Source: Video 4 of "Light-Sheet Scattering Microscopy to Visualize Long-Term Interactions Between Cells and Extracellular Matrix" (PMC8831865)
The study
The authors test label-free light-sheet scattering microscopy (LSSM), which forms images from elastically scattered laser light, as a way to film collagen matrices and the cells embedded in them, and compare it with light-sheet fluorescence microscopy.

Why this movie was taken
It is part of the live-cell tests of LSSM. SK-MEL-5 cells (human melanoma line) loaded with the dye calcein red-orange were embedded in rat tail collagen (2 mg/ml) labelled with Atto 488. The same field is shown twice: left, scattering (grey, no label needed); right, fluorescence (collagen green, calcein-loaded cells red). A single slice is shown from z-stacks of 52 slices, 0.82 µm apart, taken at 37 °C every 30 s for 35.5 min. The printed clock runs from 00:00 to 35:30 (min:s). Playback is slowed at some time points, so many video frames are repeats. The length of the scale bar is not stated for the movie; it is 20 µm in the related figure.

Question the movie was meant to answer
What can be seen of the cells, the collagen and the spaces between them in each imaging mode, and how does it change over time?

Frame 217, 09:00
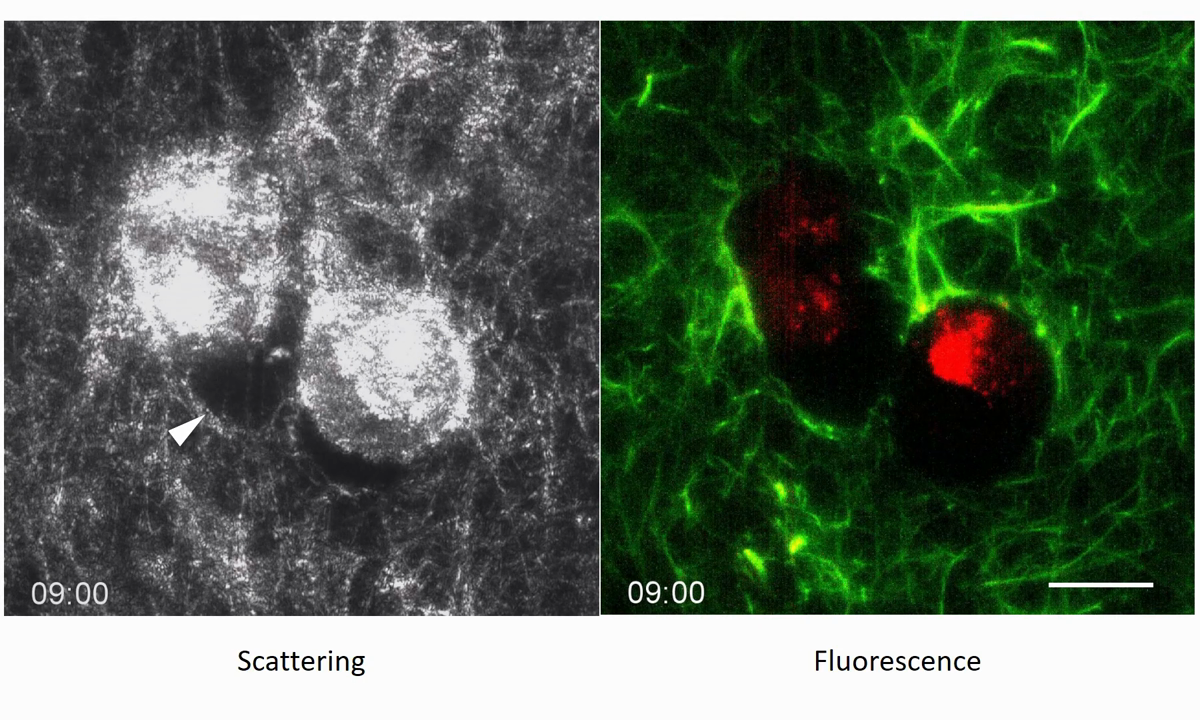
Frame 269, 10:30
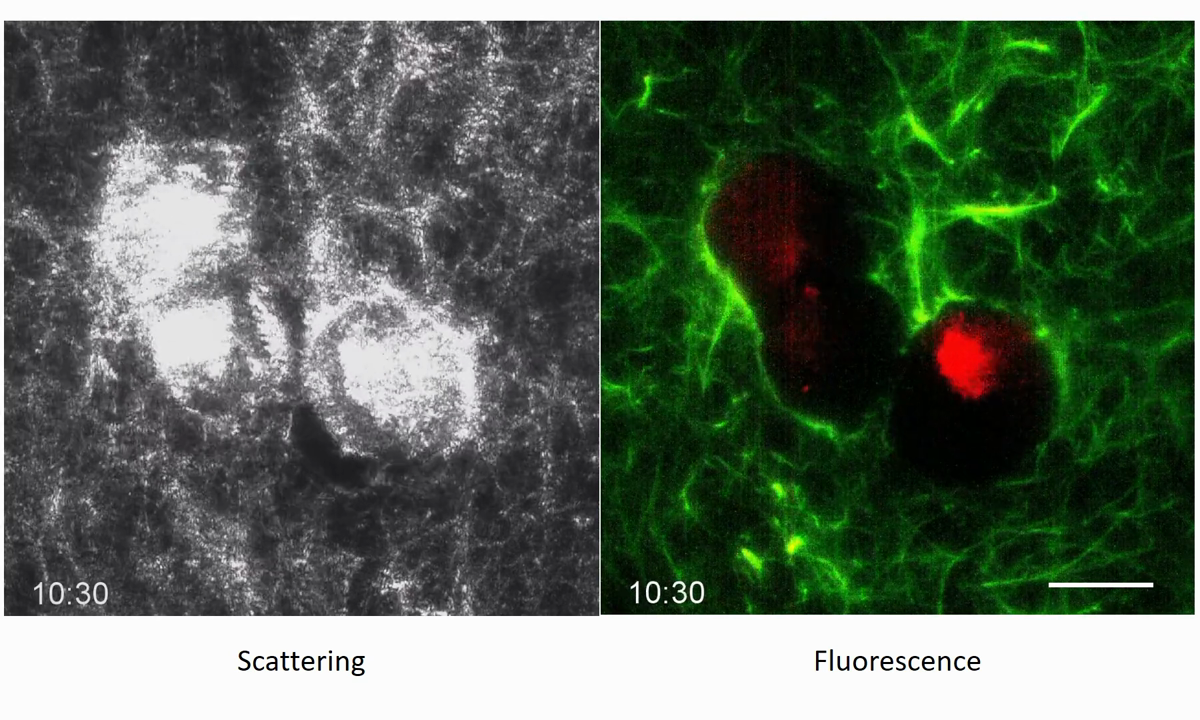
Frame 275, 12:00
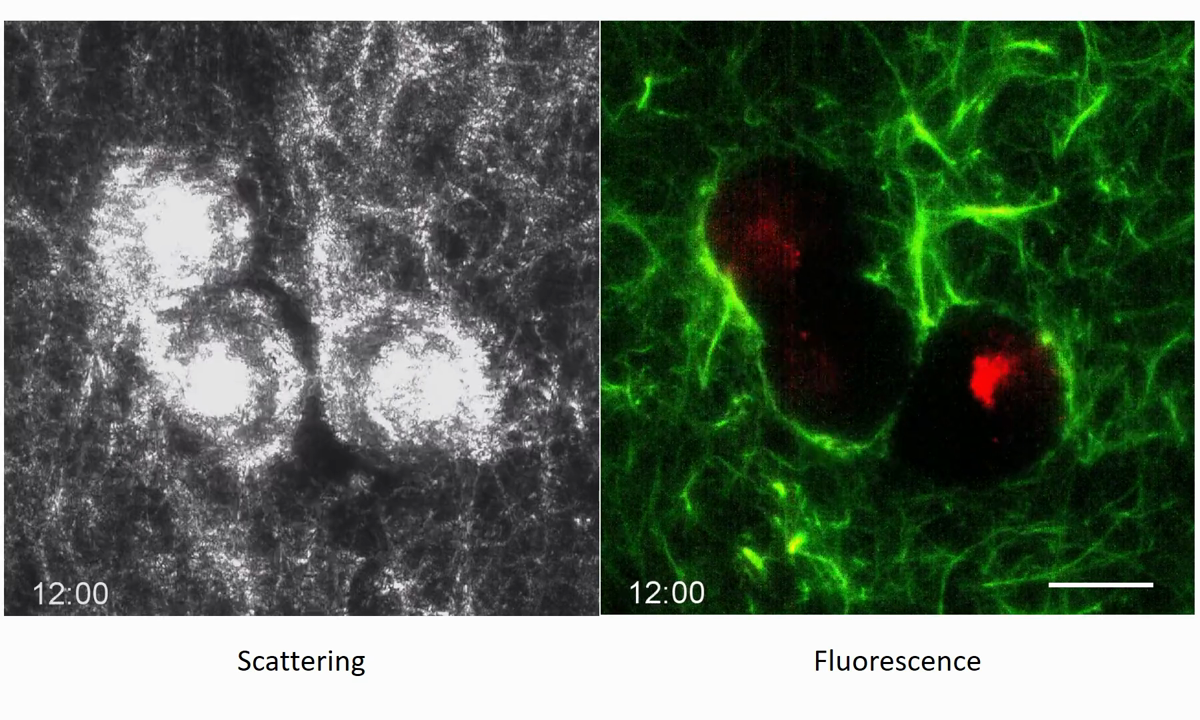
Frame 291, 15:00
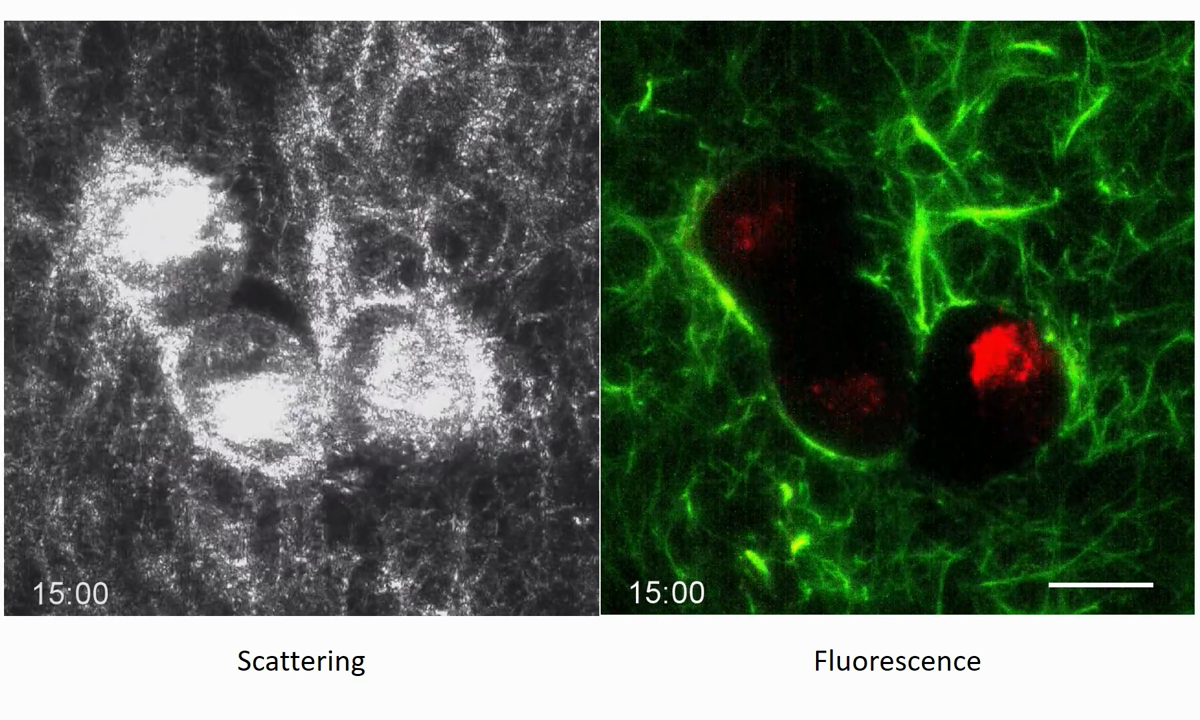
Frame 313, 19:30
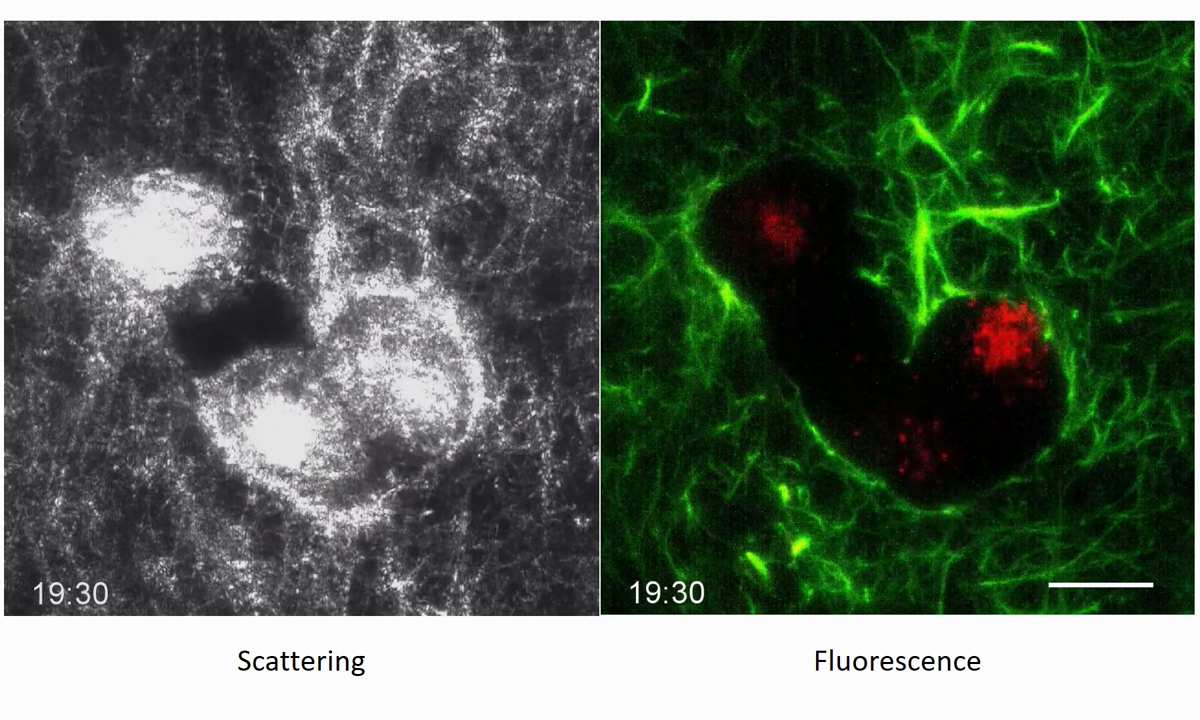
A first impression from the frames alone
The cell moves add up to one direction of circulation around the collagen notch. Seen: the notes treat each move as a separate rearrangement, but in this view nearly every large move goes anticlockwise. A cell goes down the outer wall from the upper position into the middle cavity (09:00-12:00), then along the lower wall under the third cell (16:30-20:30). The third cell's mass swings past the notch into the cavity (24:00-26:30). The lower core moves up the far side (27:30-29:00). The central cell climbs the notch side into the upper position (30:30-35:30) while the upper cell descends the outer wall (32:00-35:30). Known: small groups of confined epithelial cells can rotate coherently. Inference: three rounded melanoma cells sharing a chamber in a soft matrix may circulate as a unit, coupled by contact, shear or fluid displacement. The middle cell's disappearance and a newcomer's later arrival in the upper position could be an out-of-plane part of the same circuit. Cell identities are uncertain, and a few moves in one slice could align by chance.

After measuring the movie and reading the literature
Melanoma cells swap places, passing in opposite lanes
In one image slice of one collagen pocket, three rounded melanoma cells appear to swap places in two pairwise exchanges, each turning anticlockwise, but they do not circle the collagen notch together, because one of the three goes round it the opposite way.

Three tests that the claim needs could not be run: 3D tracking (the movie shows one slice of 52), a second chamber, and a significance test of the flow. What follows is two well-seen events in one pocket.

Three rounded melanoma cells share a V-shaped pocket in collagen, with a notch pointing in from above. The first reader saw one anticlockwise circulation around it. The moves are visible, but the notch is the wrong pivot.

Call the cell that starts in the upper position A, the right-hand cell R, and the newcomer at the top at 08:30 N. A slides down the outer wall and along the floor beneath R. At 24:30-26:30 R passes under the notch into the empty middle cavity, while A later turns up the far side. At 30:30-35:30 N descends the outer wall as R climbs beside the notch.

After drift correction, A and N sweep +135° and +80° anticlockwise about the notch tip, but R sweeps 199° clockwise; the signs survive moving the pivot. About pair midpoints, 2 of 2 main swaps are anticlockwise: A-R +43° then +110°, R-N +135°. A-R then turns back 24°. R was marked by hand from 28:30.

Optical flow, which needs no identities, gives the strongest anticlockwise motion in the lower-right chamber at 16-29.5 min (1.0-1.9 µm/min) and in the upper-left chamber at 29.5-35.5 min (2.4 µm/min). Collagen discs stay within ±0.16. Against a clean picture, the upper-left chamber also shows +0.6 at 0-12 min, flow at the notch changes sign, and step-to-step scatter is as large as most means.

Calcein granules follow N throughout, A with gaps, and R least: its granules leave the slice at 23:00-24:30.

The best reading is two successive pair exchanges, with cells passing in an outer and an inner lane. Agreement in sense has a chance of 1/2 or 1/4, so handedness is not shown. The cause is untested, and out-of-plane movement remains the main rival, because the original middle cell left the slice and N entered it.

It does not repeat: one neighbouring SK-MEL-5 pair in Video_9 keeps its axis for two hours, and three movies essentially show single cells.

The source paper uses this movie for thin filaments and says cells moved apart; Figure 3A stops at 20.5 min, and the passages read mention no exchange. The nearest opened paper shows global rotation of mammary spheroids in collagen-Matrigel; modelled confined rotation and melanoma motility in channels are known too. What is left as new is the pairwise exchange, seen twice.

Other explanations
Out-of-plane motion through one slice as the main account of at least one swap (about 28%). For: the original middle cell left the slice by 07:00, N appeared at 08:30, R's granules vanish at 23:00-24:30. Against: outlines and bright cores move continuously through most 30-s steps, and N's granules agree throughout. Only one slice of the 52 is in the movie.
Coherent circulation of all three as a driven unit (about 9%). For: pair turns share a sense; A then R occupy successive positions; the upper-left chamber also shows weak anticlockwise flow at 0-12 min (+0.6). Against: two or three events, peak flow at different times, opposite sense of R at the notch.
Moving contents or large blebs inside cells rather than whole cells (minor contributor). For: bright cores shift inside clear spheres, cells lose calcein. Against: outlines and dark cavities also move, by about a cell diameter.
Drift or display artefact (below 3%): collagen discs show no such flow; drift is mostly early and corrected.
Light damage as trigger cannot be excluded: calcein falls sharply in the first 7 min, and there is no unilluminated control.

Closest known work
Nearest opened: PMC10039078 (passages): MCF10A spheroids in collagen plus Matrigel perform stochastic global rotations. Same: cells rotating together within a collagen matrix. Different: many epithelial cells, one common rotation, tracked in 3D. Left as new: pairwise exchange of rounded melanoma cells in opposite lanes, 2 events.
PMC4686989 (opened, passages): model of coherent rotation of confined epithelial cells, sensitive to cell-cell contact. Different: simulated monolayers.
PMC8423822 (opened, passages): A375-M2 melanoma cells in microchannels bleb and migrate, faster with less adhesion. Same: confined melanoma motility. Different: no exchange or rotation in the passages read.
PMC9120158 (abstract only): antiparallel endothelial streams on grooves. Same: opposite lanes. Different: monolayer.
PMC9943890 (abstract only): rotation of T84 colonies.
PMC3277511 (recalled as coherent angular motion in glandular cells; not in the collection, so untested).

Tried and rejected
First drift estimate used windows that held fixed overlays (clock, scale bar, arrow) and gave false zeros and a 160-px jump; replaced by other windows. The automatic tracker lost R to the bright notch collagen from 28:30; R was marked by hand, so its last window is less certain. Rotation about the centroid of the three cells also gave opposite signs (A +142°, N +115°, R -217°). My earlier wording that upper-left flow appears only at 29.5-35.5 min and that there is little rotation in the first 8 min was too strong: that chamber shows +0.6 at 0-12 min. Two searches on doublet and cancer-cluster rotation found nothing closer.

